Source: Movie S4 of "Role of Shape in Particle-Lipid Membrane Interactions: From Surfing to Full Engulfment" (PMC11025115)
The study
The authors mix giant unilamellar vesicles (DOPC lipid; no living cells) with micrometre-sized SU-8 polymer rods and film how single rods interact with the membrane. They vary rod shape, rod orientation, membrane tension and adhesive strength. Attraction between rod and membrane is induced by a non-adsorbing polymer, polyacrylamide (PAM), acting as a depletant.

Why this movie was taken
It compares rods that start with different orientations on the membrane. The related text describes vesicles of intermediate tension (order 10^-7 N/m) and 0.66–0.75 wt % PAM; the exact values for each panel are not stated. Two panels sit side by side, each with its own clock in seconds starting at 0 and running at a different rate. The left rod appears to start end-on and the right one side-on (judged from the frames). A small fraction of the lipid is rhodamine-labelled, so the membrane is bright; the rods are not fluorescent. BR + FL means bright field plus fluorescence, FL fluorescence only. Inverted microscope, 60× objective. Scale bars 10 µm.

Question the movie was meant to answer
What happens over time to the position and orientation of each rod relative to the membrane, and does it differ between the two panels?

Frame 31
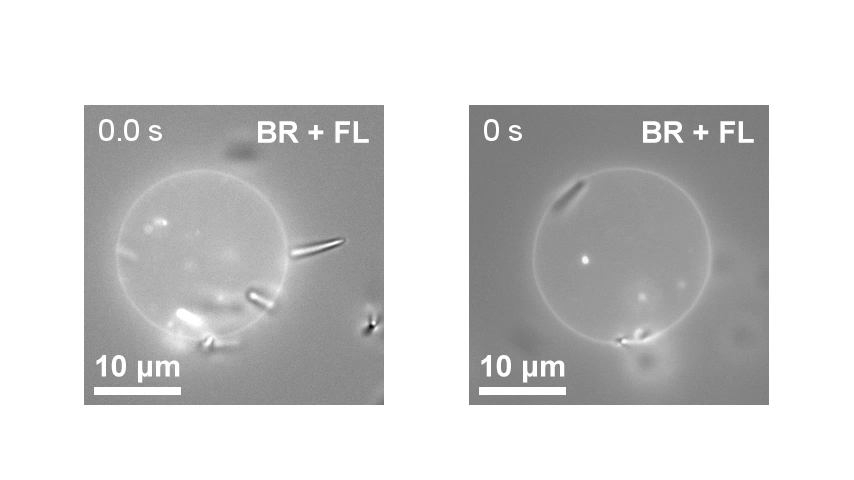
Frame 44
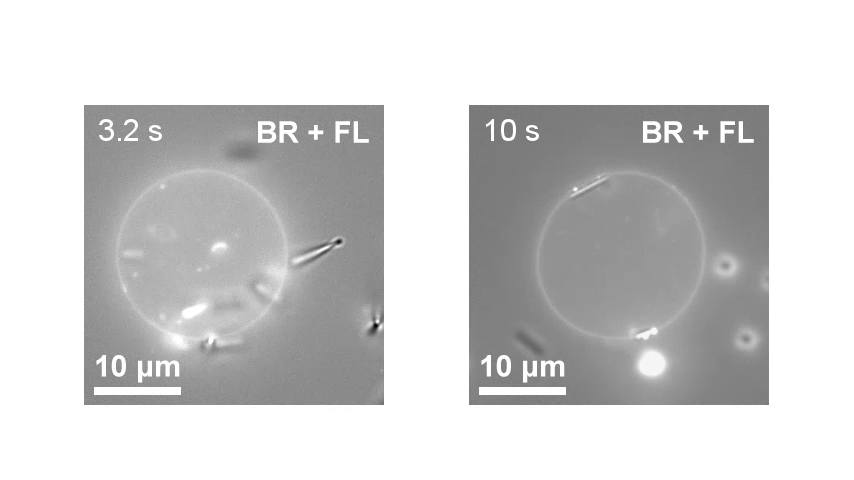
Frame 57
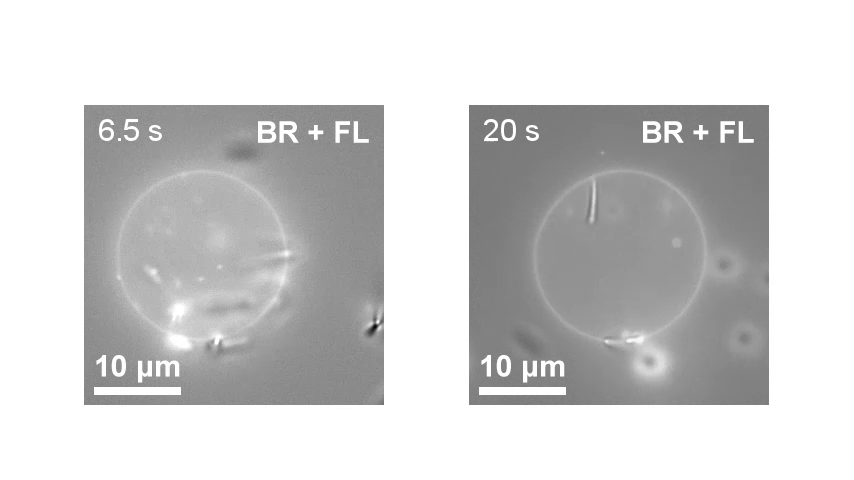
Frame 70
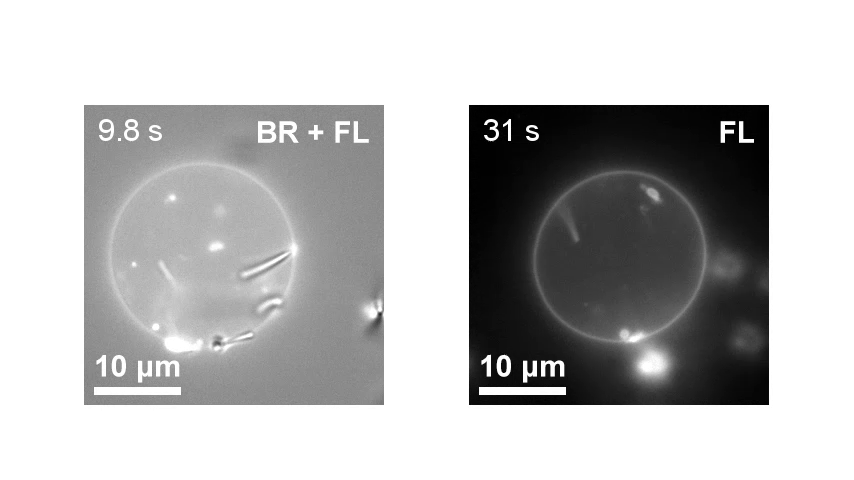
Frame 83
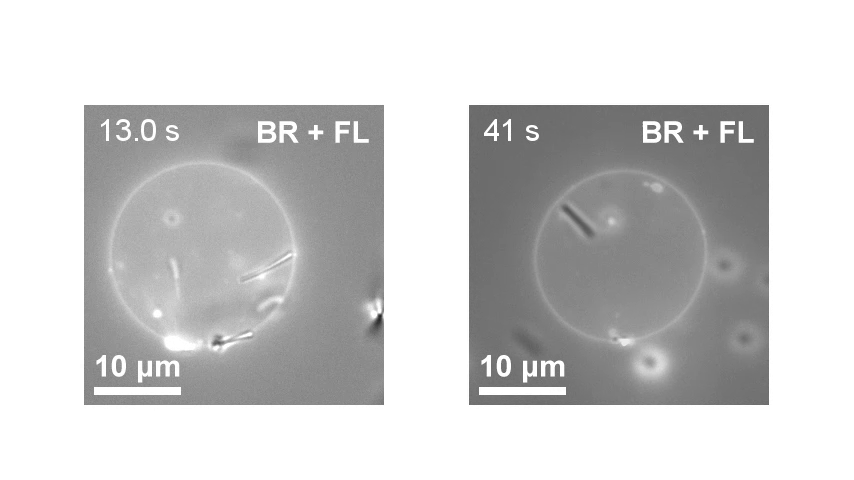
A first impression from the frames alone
Two-speed entry: a sub-second plunge, then about ten-fold slower uptake of the last part of the rod. Frames: the rod is essentially outside at 3.5 s. About three quarters of its ~6.5 µm shaft is inside at 4.2 s. The remaining ~1.5 µm then takes roughly 2 s (5.0, 5.5, 6.2, 6.5 s). Established: along a uniform cylinder, adhesion gain and bending plus tension cost per length are constant, and drag changes little with depth, so a sharp slowdown is not expected from the simplest wrapping picture. Inference: the rear may slow because the membrane must narrow from a collar to a neck around the blunt end, because tension rises as area is taken up, or because the rod tilts out of plane. The first phase may be too fast for a membrane that adheres and advances step by step, and could instead be an instability released after a tip barrier. The notes mention the slower rest but do not explain it.

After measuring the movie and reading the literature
Rod plunges into vesicle, then slows
In one filmed event a plastic rod was pulled most of the way into a lipid bubble within about three quarters of a second and then slowed, but a distinct second, ten-fold slower stage is not established and was absent in the two other single rods that could be compared.

Tests that failed or could not be run come first. Height was not recorded, and only one tip-first entry at intermediate tension is available. Over frames 46-62 a single exponential approach describes the rear end better than two constant speeds (AIC 23.8 against 34.8); two speeds win only when the series is cut at frame 56. A membrane-fluctuation test for rising tension found no change, near its noise floor. The slow tail is absent in 2 of 2 single rods entering low-tension vesicles.

What is seen, in 1 of 1 events: a rod about 6.5 µm long waits end-on, then its rear end comes in by 4.2 µm in 0.75 s (mean 5.6 µm/s) and by about 1.3 µm over the next 2 s. From 4.25 to 5 s both ends slide inward together at constant projected length, so the first part of the slowdown is not simple tilt. After that the reading weakens. The focal plane lay about 4 µm from the equator until refocusing, the front loses contrast, and the rear reading rebounds to about its later level. If the rear was already at equatorial height at 4.25 s it was close to its final position. I therefore keep 'abrupt entry, then marked slowing', and drop the sharp two-stage, ten-fold statement.

In Movie S6 a curved rod of about 7 µm goes from 6.2 to 2.8 to 0.1 µm outside in two 0.2 s frames and then stays at the contour. A shorter flat-tipped rod does the same in 0.4 s. The flat tip there argues against rear closure alone as a sufficient cause. A two-rod cluster in Movie S5 does jump and then lingers, but its partner rod confounds it.

The claim that the plunge is too fast for adhesion is not supported: the paper's values give about 1 pN of pull, adequate by my drag estimate with an assumed viscosity. Why the pull fades is untested. Area use could raise tension and give a stall near 4.6-5.3 µm, but plausible inputs span 0-7.8 µm, and the authors assume area is constant.

The paper says 'a few seconds or less', skips the tail in Fig 2b and plots depth as colour at 1 s steps in Fig 2f; supplement pages 3 and 5 add no kinetics. Unequal wrapping speed is known for dumbbells. What is new is one uniform rod that slows: a lead for faster, equatorial imaging.

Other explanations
(a) Focus and projection as main cause of the tail: 0.35. For: off-equator plane, loss of front contrast, equatorial reading at frame 48 already near final, rebound of the rear reading. Against: the rod is sharply imaged at frame 48 and both ends slide in at constant length in frames 48-51. Cannot be settled without z-data.
(b) Collar-to-neck closure at the rear: a sub-case of fading drive, about 0.2 within the 0.5. For: about 1 µm left, authors invoke a catenoidal neck. Against as a sufficient cause: in S6 the flat-tipped rod, with a bright membrane patch at its rear, goes from 19.2 to 8.8 to 0.0 px outside in 0.4 s.
(c) Drag rising with depth: under 0.1; polymer is outside, so fluid drag should fall; membrane viscosity is unmeasured.
(d) Release over a tip barrier: compatible with the sudden start after 3.5 s of waiting; speed does not require it; untested.
(e) Repeats or splices: rejected for the left panel.

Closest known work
Nearest: PMC10214445 (passages read): dumbbells wrapped by GUVs; in simulations the first lobe is fast and wrapping slows markedly at the waist, with the same qualitative behaviour in experiments; higher tension lengthens wrapping. Same: unequal stages, bending and tension set the pace. Left as new: slowing on a uniform rod without a waist, with depletion adhesion, in about 3 s; one event only.
PMC12636076 (passages read): depletion-driven engulfment of small vesicles stops part-way when excess area is insufficient. Same: adhesion and area limit. Differs: end states, no rods or entry speed in the passages read.
PMC9813155 (passages read): beads pushed into GUVs by optical tweezers; not spontaneous rod entry.
PMC10372639, PMC9101053: only openings seen in searches.
PMC11025115 (source): read.

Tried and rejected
Two-constant-speed model: not preferred over one exponential in the full window. Contour fluctuations as a tension readout: apparent drop (0.21 to 0.134 px) disappeared after masking contents (p = 0.34). Pre-entry noise of the rear tip: spoiled by two mis-detections. Front tracking after frame 53: contrast too low. Vesicle recoil: within drift. S6 right rod inner end unreliable in frames 63-65, outer end used; S6 left rear end mis-detected inside the vesicle in frames 67-71, not used. S6 radius first taken as 17.5 µm by eye, corrected to 16.1-16.9 µm. Could not be run: 3D position, calibrated defocus, more intermediate-tension entries, measured PAM viscosity.

